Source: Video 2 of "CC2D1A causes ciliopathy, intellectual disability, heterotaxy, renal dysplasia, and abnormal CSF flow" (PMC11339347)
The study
The authors found CC2D1A variants in patients with intellectual disability and test what the gene does, using Xenopus tropicalis tadpoles, Drosophila and patient fibroblasts. In tadpoles, cc2d1a is targeted by injecting CRISPR sgRNA and Cas9 into the early embryo.

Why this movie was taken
It is part of the analysis of cerebrospinal fluid (CSF) movement in the brain ventricles. Live, anaesthetised tadpoles (stage 45 in the caption, 46 in the text) were imaged by label-free optical coherence tomography (OCT) in midsagittal section. Left: control; right: cc2d1a CRISPR tadpole. Top row: greyscale OCT; the bright specks in the ventricles are particles in the CSF. Bottom row: the same views with temporal colour coding of particle trajectories (colour stands for frame number). Arrows labelled FF1 to FF5 mark named local flow fields; some arrows are white and some red. Printed clock 0.00 to 1.83 s, 30 frames per second. Scale bar 100 µm.

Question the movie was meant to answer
How do particles move in each flow field of the brain ventricles, and does this differ between the control and the cc2d1a CRISPR tadpole?

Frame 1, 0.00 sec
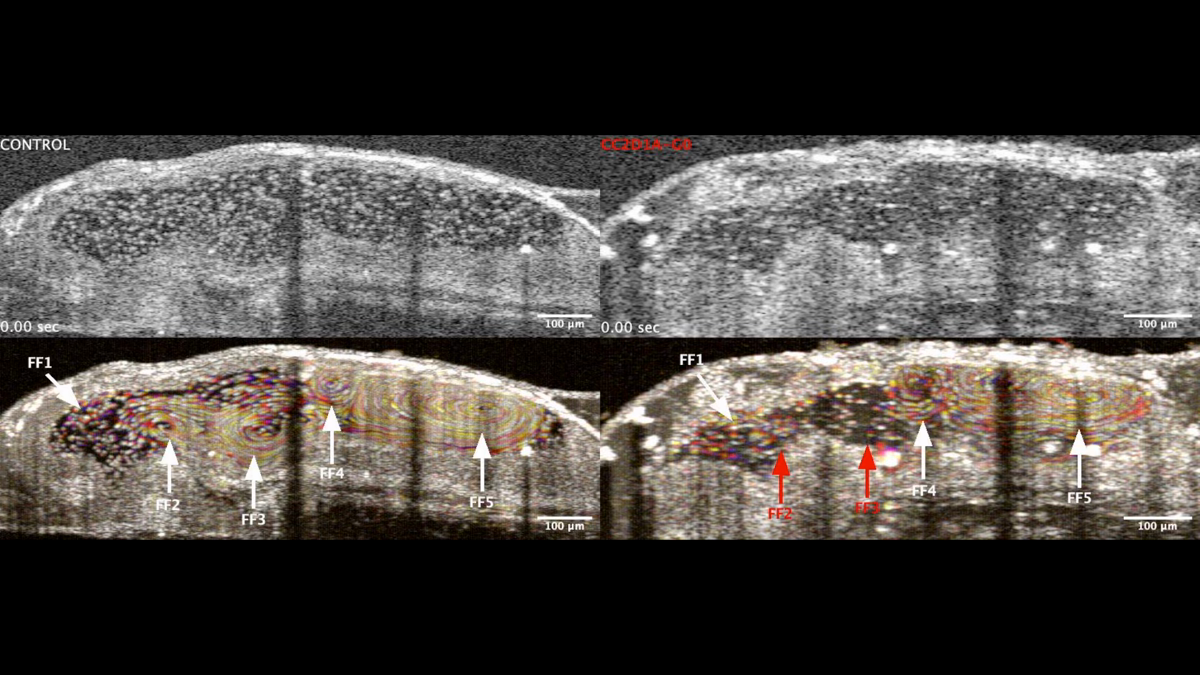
The brain ventricles of these tadpoles are a chain of CSF-filled cavities lined by ependymal cells, many of which carry motile cilia. In earlier work on *Xenopus*, the beating of these cilia drove local CSF circulation: coordinated beating along curved walls turns the fluid into separate vortices that mix and carry solutes. Heartbeat and body movement can add to-and-fro displacement, but steady rotation points to cilia. The flow fields probably run from FF1 in the forebrain back to FF4 and FF5 in the hindbrain ventricle. The experiment asks whether circulation still forms in each region when cc2d1a is disrupted, probably mosaically, since embryos were injected.

In both animals the ventricles are open and contain particles that can report flow, though they look sparser in the CRISPR tadpole. A single greyscale frame cannot show motion, but the trajectory maps already do, apparently summing many frames. Control CSF circulates in nested loops at FF2 to FF5, while particles at FF1 leave mostly compact spots, so net transport there is weak. In the CRISPR tadpole, CSF still swirls at FF4 and follows long curved paths at FF5, but at FF2 and FF3 particles leave spots or short streaks without clear vortices. This suggests a regional loss of drive, although altered ventricle shape or section plane could contribute.

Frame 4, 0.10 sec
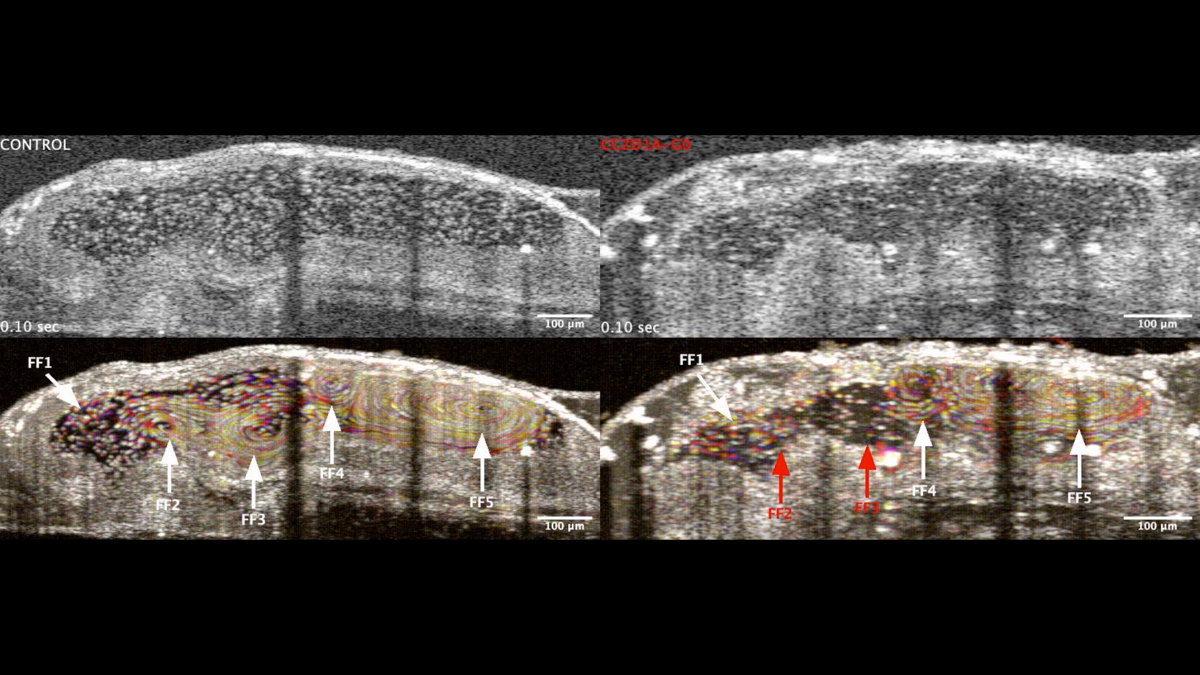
Cilia-lined walls are already moving CSF in both hindbrain ventricles, in opposite directions at floor and roof. At control FF5 the fluid runs tailward in the lower half of the ventricle at about 300 µm per second by the printed clock, and the CRISPR hindbrain matches it at about 290. After three frames the particle pattern here has completely rearranged, while solid tissue is almost unchanged, so the change is transport and not speckle. The walls stay in place, so the brain is not shaking the fluid.

Further forward the two brains already differ. Control FF3 sends CSF tailward along its floor at about 125 µm per second, and FF2 carries it headward under the roof at about 60. At CRISPR FF3 the same few particles keep their places. At this scale viscosity stops flow almost at once when the drive stops, so the moving fields need continuous force. In earlier work, *Xenopus* tadpoles with paralysed cilia lost CSF circulation (PMC7731788), so the drive is probably ciliary, although no cilia are resolved here.

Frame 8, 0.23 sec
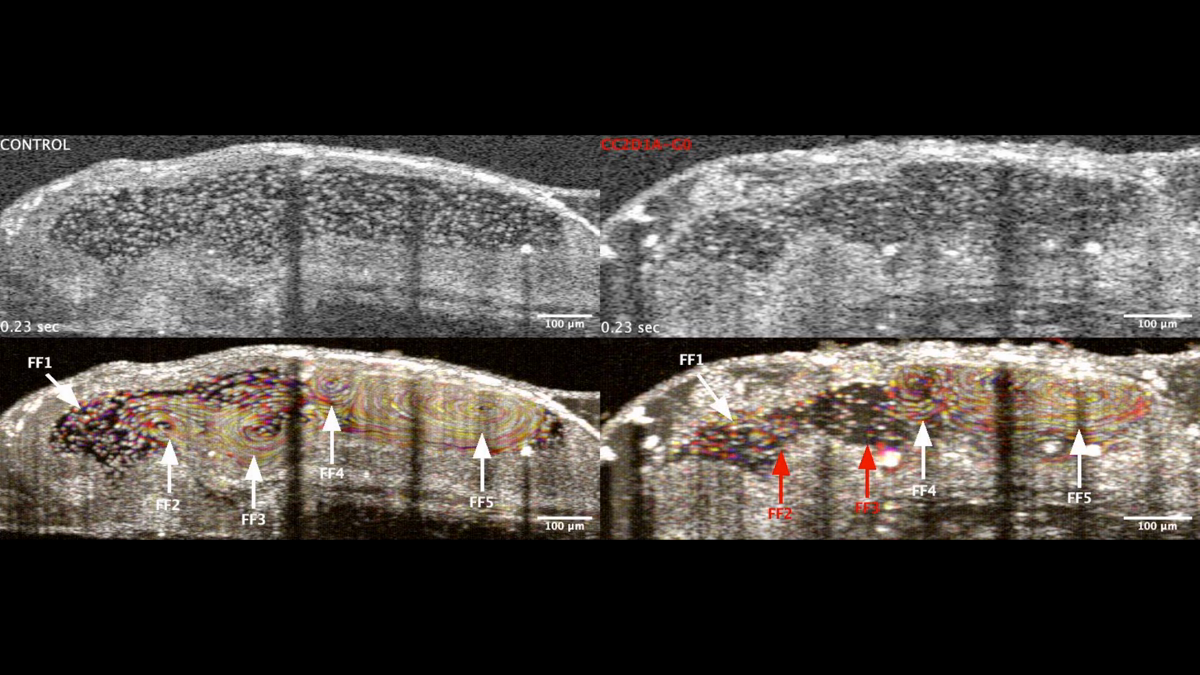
The drive holds steady in both tadpoles: control FF5 still carries CSF tailward at about 300 µm per second, and the CRISPR hindbrain at about 290. The ventricle walls do not move.

The main contrast is at FF3. In the CRISPR tadpole its particles look somewhat sparse, but they are pinned: the pattern drifts by no more than about 2 µm per second, while control FF3 carries its particles along the floor at about 130. A weak vortex missed for want of tracers is therefore unlikely, since even a few particles in such a vortex would shift. Control FF1 shows what slow but real transport looks like: its many particles creep at about 10 µm per second, enough to leave only spots or short marks in the map. CRISPR FF4 keeps turning close behind the still FF3. In viscous flow the influence of one driven patch fades with distance, so neighbouring fields can probably fail separately.

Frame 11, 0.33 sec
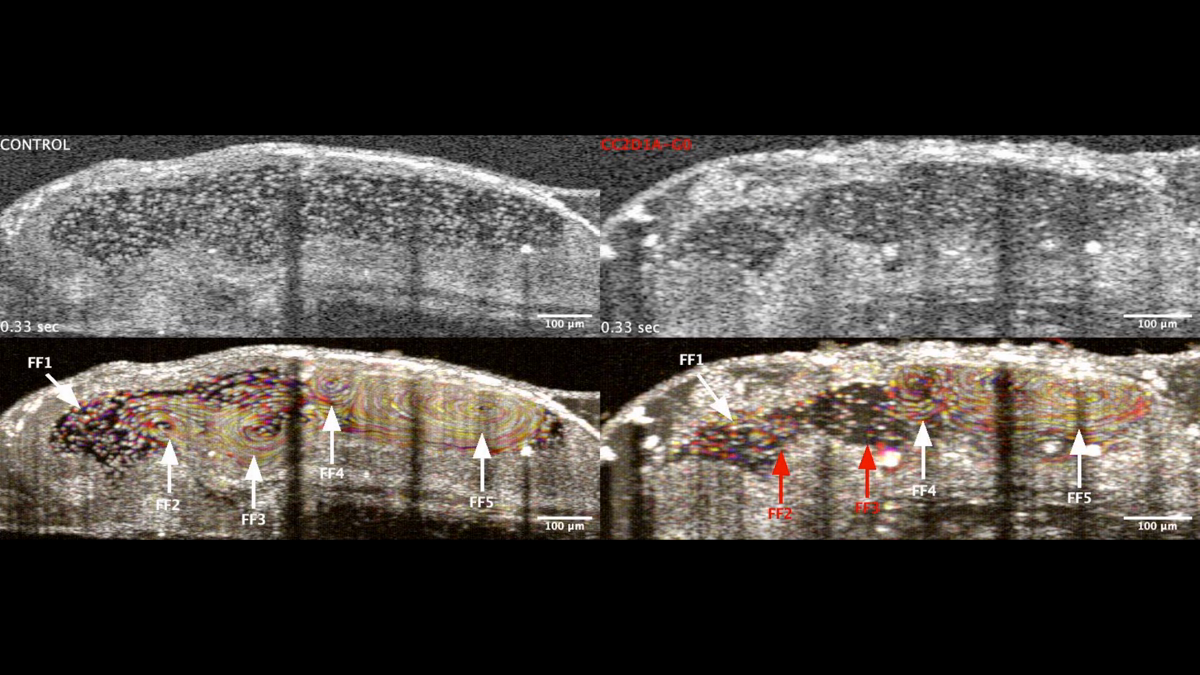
CSF in the control hindbrain circulates at FF5 in one large steady cell: headward just under the roof, down at its front and tailward below, at about 295 µm per second in the lower half over this interval. Behind its centre the fluid rises to the roof again. The CRISPR hindbrain turns the same way at a similar speed, about 275, so its ciliated cells are still pushing in the normal direction. These speeds are several times the 33 µm per second median reported for this compartment at the same stage (PMC7731788), so comparisons between fields and animals are safer than absolute values.

The CRISPR deficit stays at FF2 and FF3. Because injected embryos are usually mosaic, the hindbrain may be driven by cells that kept working cc2d1a, or may depend on it less. In earlier work, losing foxj1 or c21orf59, both needed for motile cilia, abolished FF1 to FF4 but only slowed FF5 (PMC6470164), so FF5 may be robust in general. FF4 was lost in those tadpoles but turns here, so the defect here is narrower.

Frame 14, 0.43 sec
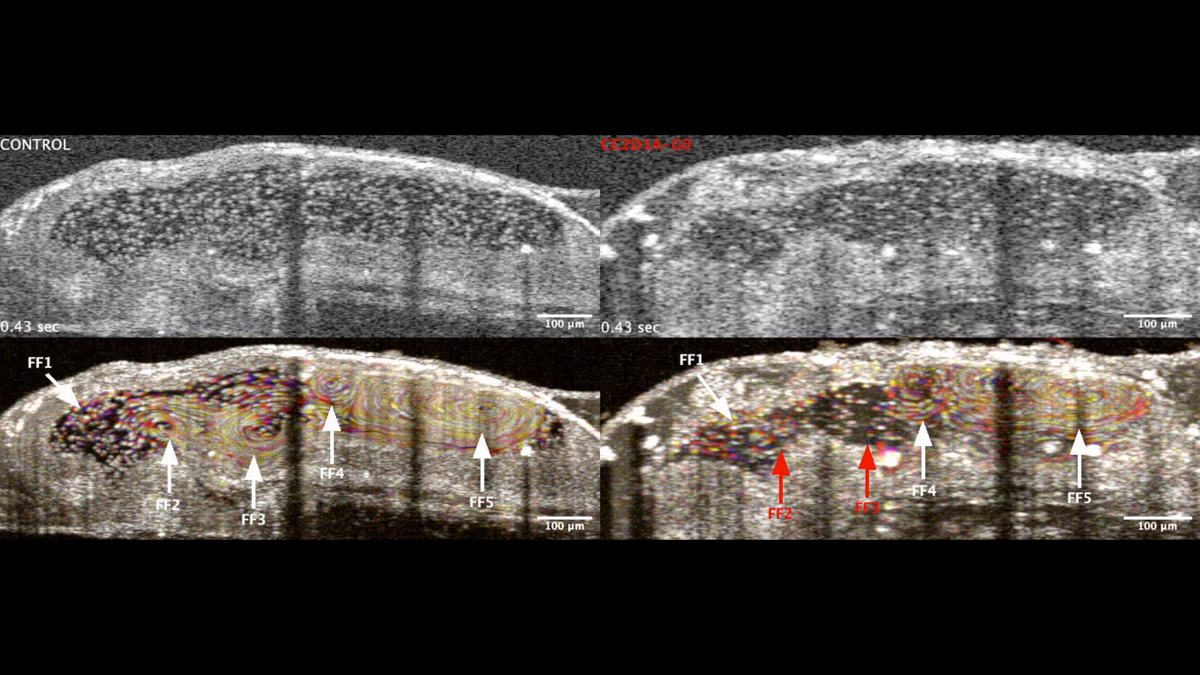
CSF flow is unchanged in every field, without surge, stall or reversal. In the control, speed rises toward the hindbrain: about 10 µm per second at FF1, 60 under the roof at FF2, 140 along the floor at FF3 and 290 in the lower half of FF5. Earlier OCT work found the same gradient from forebrain to hindbrain (PMC7731788). In the CRISPR tadpole the gradient breaks at FF3, which stays nearly still between a slowly turning forebrain cavity and a fast hindbrain.

The brain itself holds still, with one exception. A bright, shadow-casting body about 20 µm wide, in the CRISPR floor just behind FF3, has sunk by about 4 to 5 µm since the start while the tissue around it has not moved. It could be a blood cell in a small vessel or a clump in a pocket of fluid. It does not report flow in the ventricle. Whether the cilia at FF3 are missing, immotile or poorly aligned cannot be told here.

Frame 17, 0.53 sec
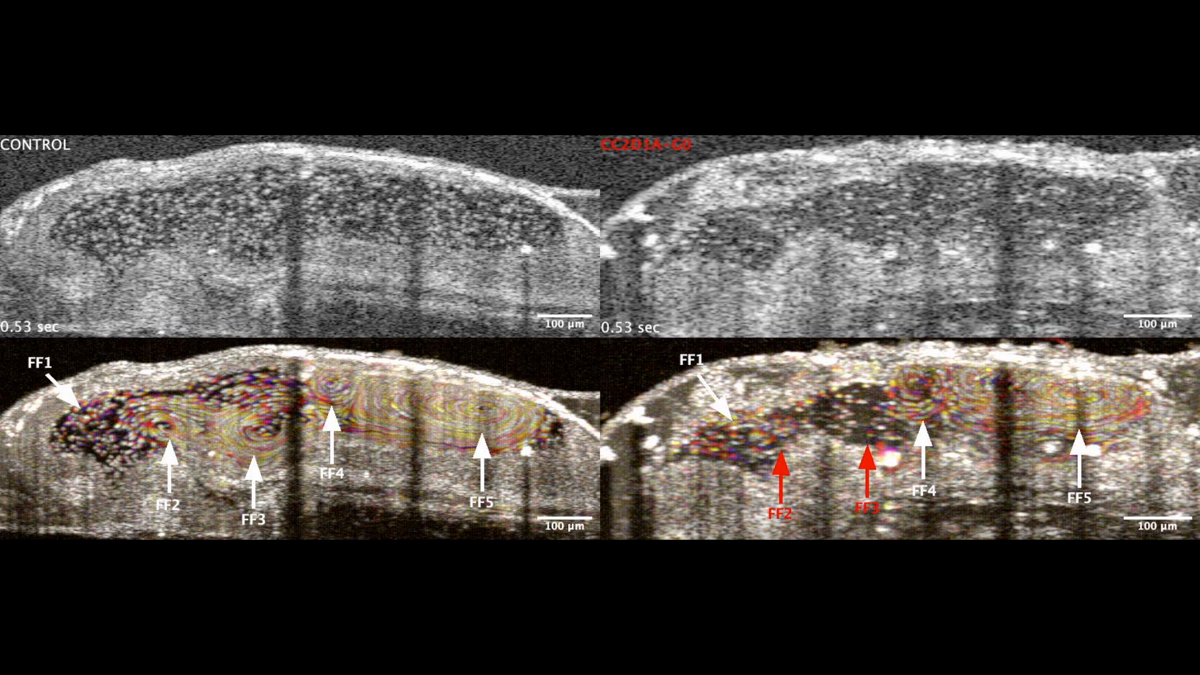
CSF drive stays steady: control FF5 moves tailward at about 300 µm per second, FF4 returns CSF headward along its lower side at about 110, and both directions hold in the CRISPR hindbrain. Just over half a second has now passed, probably about one heartbeat for a tadpole of this age, although anaesthesia can slow the heart. Neither the walls nor the flow speed shows a pulse. This fits earlier work in which removing the heart changed neither the direction nor the speed of CSF flow in stage 46 tadpoles (PMC7731788).

The dark vertical bands are shadows, probably cast by pigment cells in the overlying skin, so broken trails there do not mean stalled CSF. The darkest band in the CRISPR tadpole lies between FF4 and FF5, away from FF2 and FF3, so it cannot explain their missing vortices. The bright body in the floor behind CRISPR FF3 keeps sinking slowly, while the spots beneath FF5 hold their places.

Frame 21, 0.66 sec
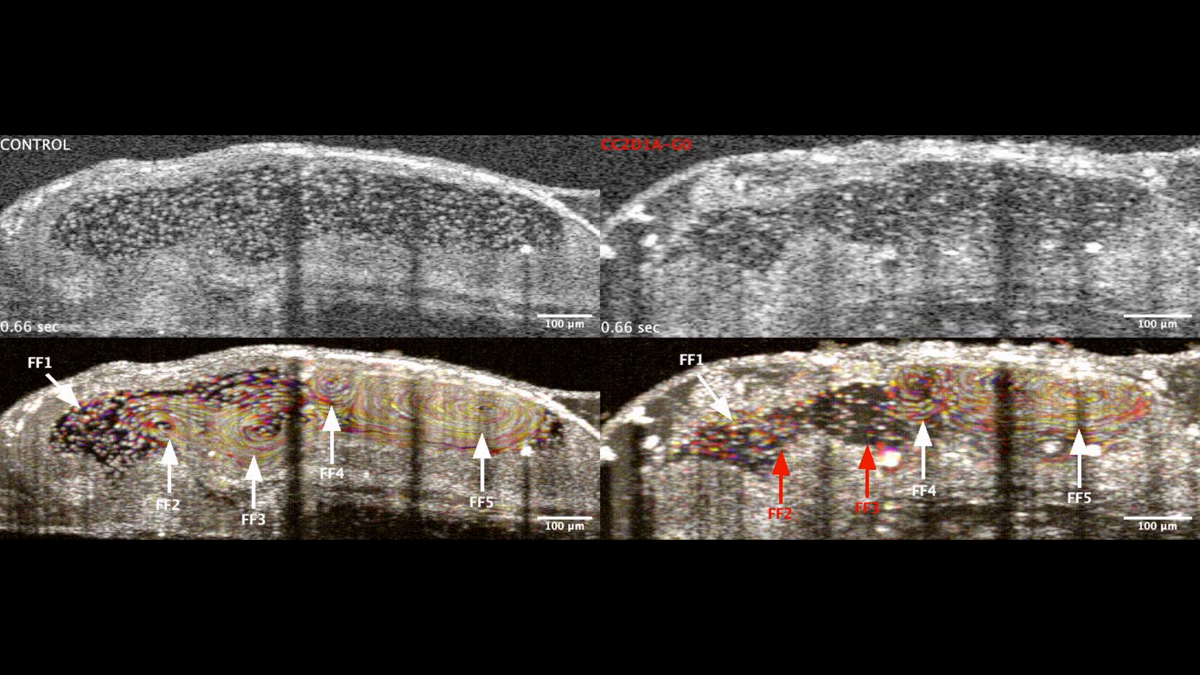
CSF flow is unchanged over this 0.13 s, with control FF5 still at about 285 µm per second and the CRISPR hindbrain at about 290. The two red-marked fields of the CRISPR tadpole are not failing in the same way. At FF3 the particles are almost fixed in place. At FF2 they move, but slowly, at about 10 to 20 µm per second, which leaves tinted spots and short streaks in the map.

This slow motion is organised. CSF in the CRISPR forward cavity goes tailward beneath the roof at about 30 µm per second, down at the rear where FF2 is marked, and headward along the lower side at about 15. That is the same sense of rotation as control FF1, but it fills the space where FF2 should turn the other way. The tadpole has therefore lost the counter-rotating FF2 vortex while some forebrain drive remains. Where circulation is lost, as at FF3, solutes must rely more on diffusion, which probably takes tens of seconds for a protein to cross 100 µm.

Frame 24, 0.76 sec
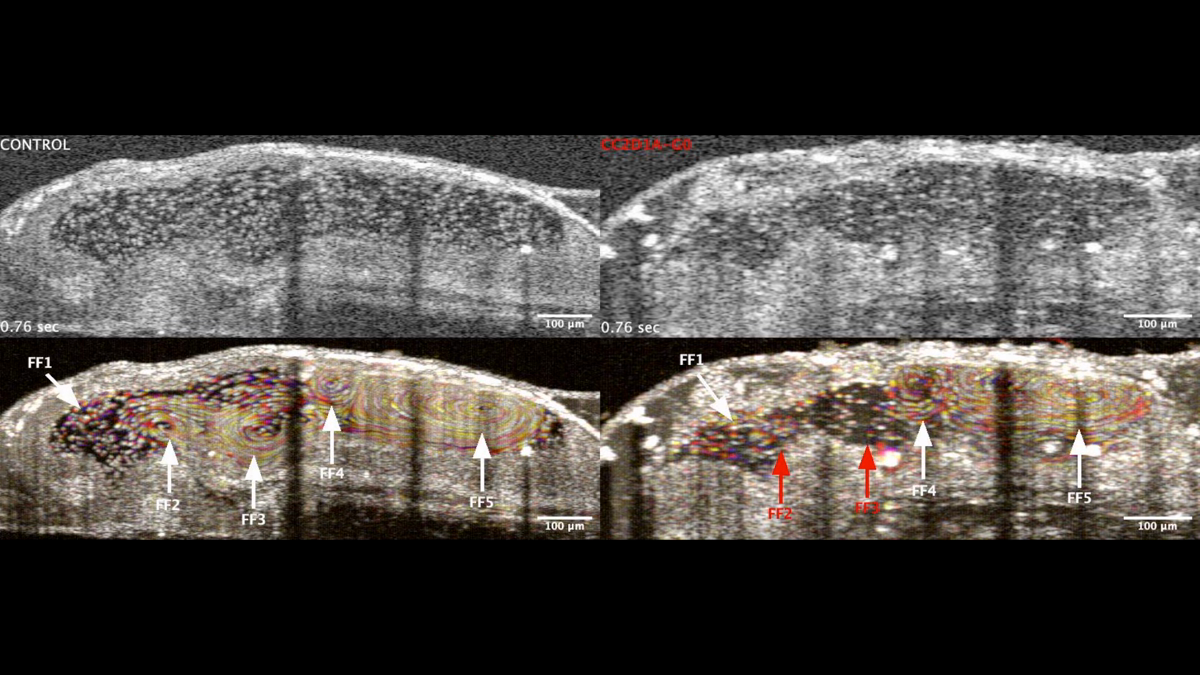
CSF flow is steady in both animals over this tenth of a second: control FF5 moves at about 310 µm per second, FF2 at about 50 and the CRISPR hindbrain at about 275, while CRISPR FF3 stays still.

The shape of the affected region differs too. Control FF2 and FF3 lie in one broad cavity, roughly 120 µm deep between them, where CSF streams headward from FF3 into FF2 beneath the roof, so the two fields feed each other. In the CRISPR tadpole tissue bulges up between them and leaves a neck only about 45 µm deep, which could add drag and limit exchange. Narrowing alone should not stop rotation in the wider space at FF3 if its cilia were driving normally. Shape and drive may also be linked: in earlier work, losing c21orf59, which cilia need to move, both narrowed the aqueduct and abolished FF1 to FF4 (PMC6470164). An off-midline section could also produce the apparent narrowing.

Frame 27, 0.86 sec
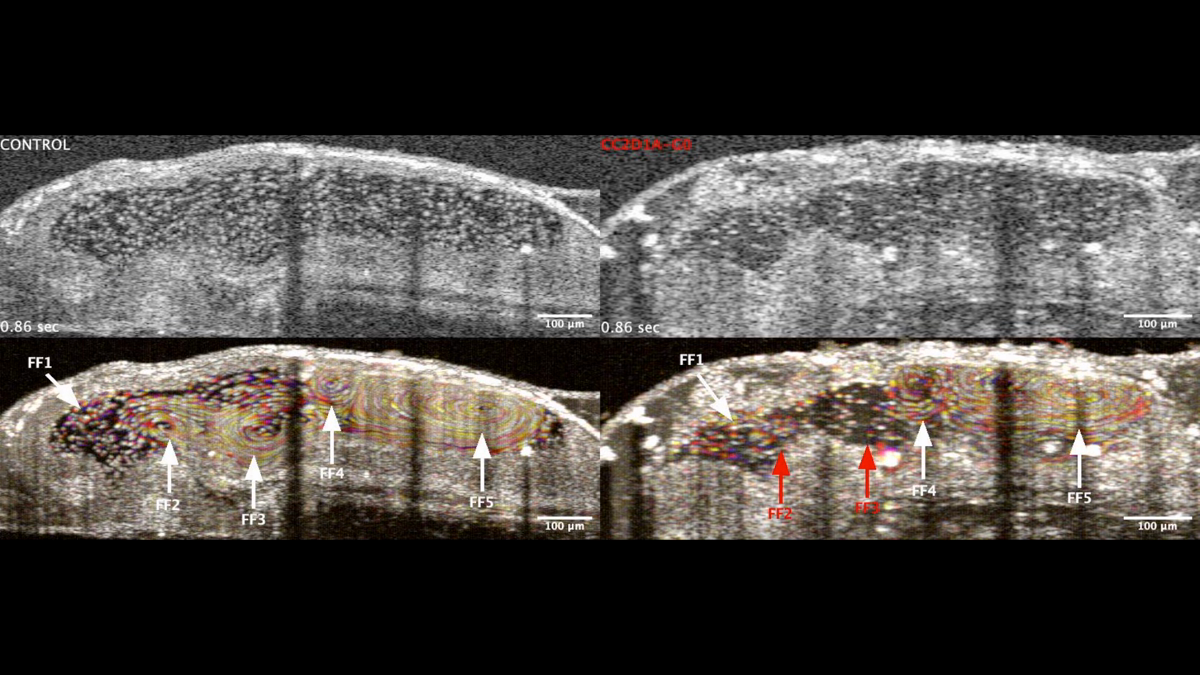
CSF keeps circulating without change: control FF3 moves at about 130 µm per second along its floor and FF5 at about 305, and the CRISPR hindbrain at about 305.

The control flow hints at where FF3 is driven. CSF runs tailward along the floor several times faster than it returns headward above, where it slows from about 27 µm per second over the vortex to about 13 near the roof. In viscous flow speed falls away from the driving surface, so ciliated floor cells probably supply most of the force. Earlier work also placed FF3 at the floor of the midbrain ventricle, with slower dorsal flow (PMC6470164), and found foxj1, a marker of motile cilia, along the ventral midline (PMC3848805). In the CRISPR tadpole the floor bulges upward beside this same field and the fast floor stream is missing. Disturbed floor tissue could thus affect both ventricle shape and ciliary drive, so the two explanations need not be independent. The cilia themselves are not visible, so this remains a guess.

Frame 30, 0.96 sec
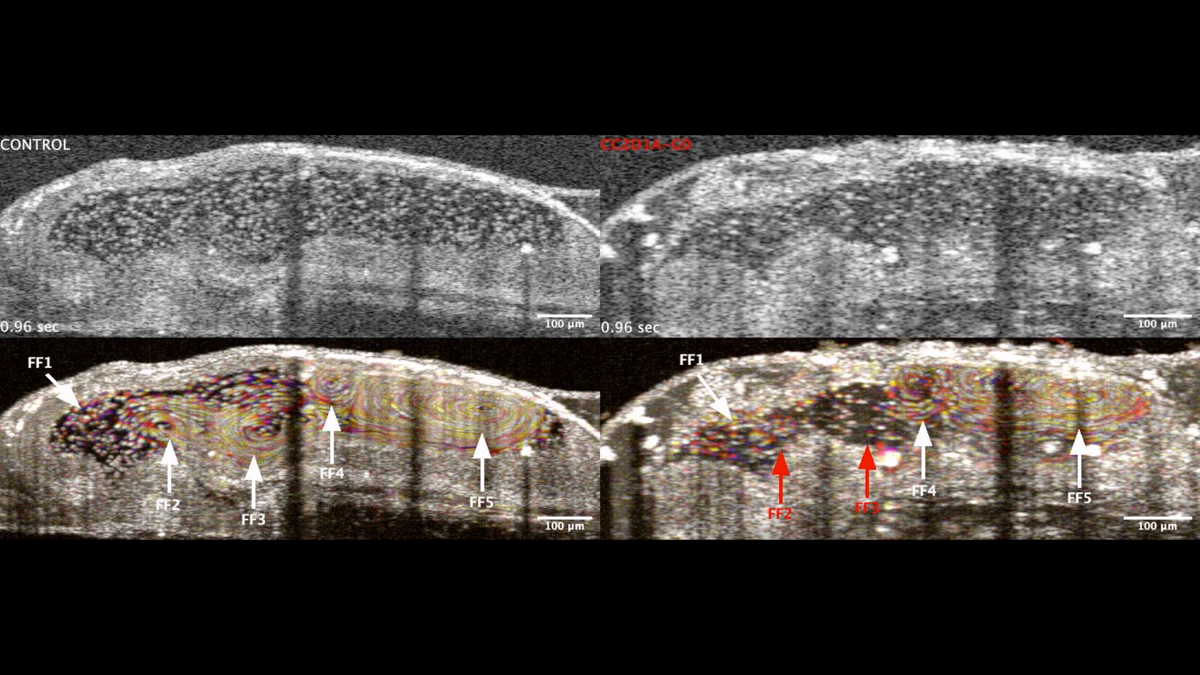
CSF flow holds steady over this tenth of a second, at about 310 µm per second in the lower half of control FF5 and about 325 in the CRISPR hindbrain. Tissue spots beneath the control ventricle stay fixed.

The preserved CRISPR FF5 is more normal than its map suggests. Its trails look more broken and its centre is harder to define, but its fluid turns in the same sense as the control, headward under the roof and tailward below, at a comparable speed. Lower contrast, fewer particles in focus and the shadow crossing FF5 can account for the broken trails. FF4 may be less fully preserved: its lower limb runs headward at about 40 to 60 µm per second, against about 100 in the control, in a vortex otherwise turning the same way. One animal of each kind cannot show whether that is a mild loss of drive. The clear deficit remains at FF2 and FF3.

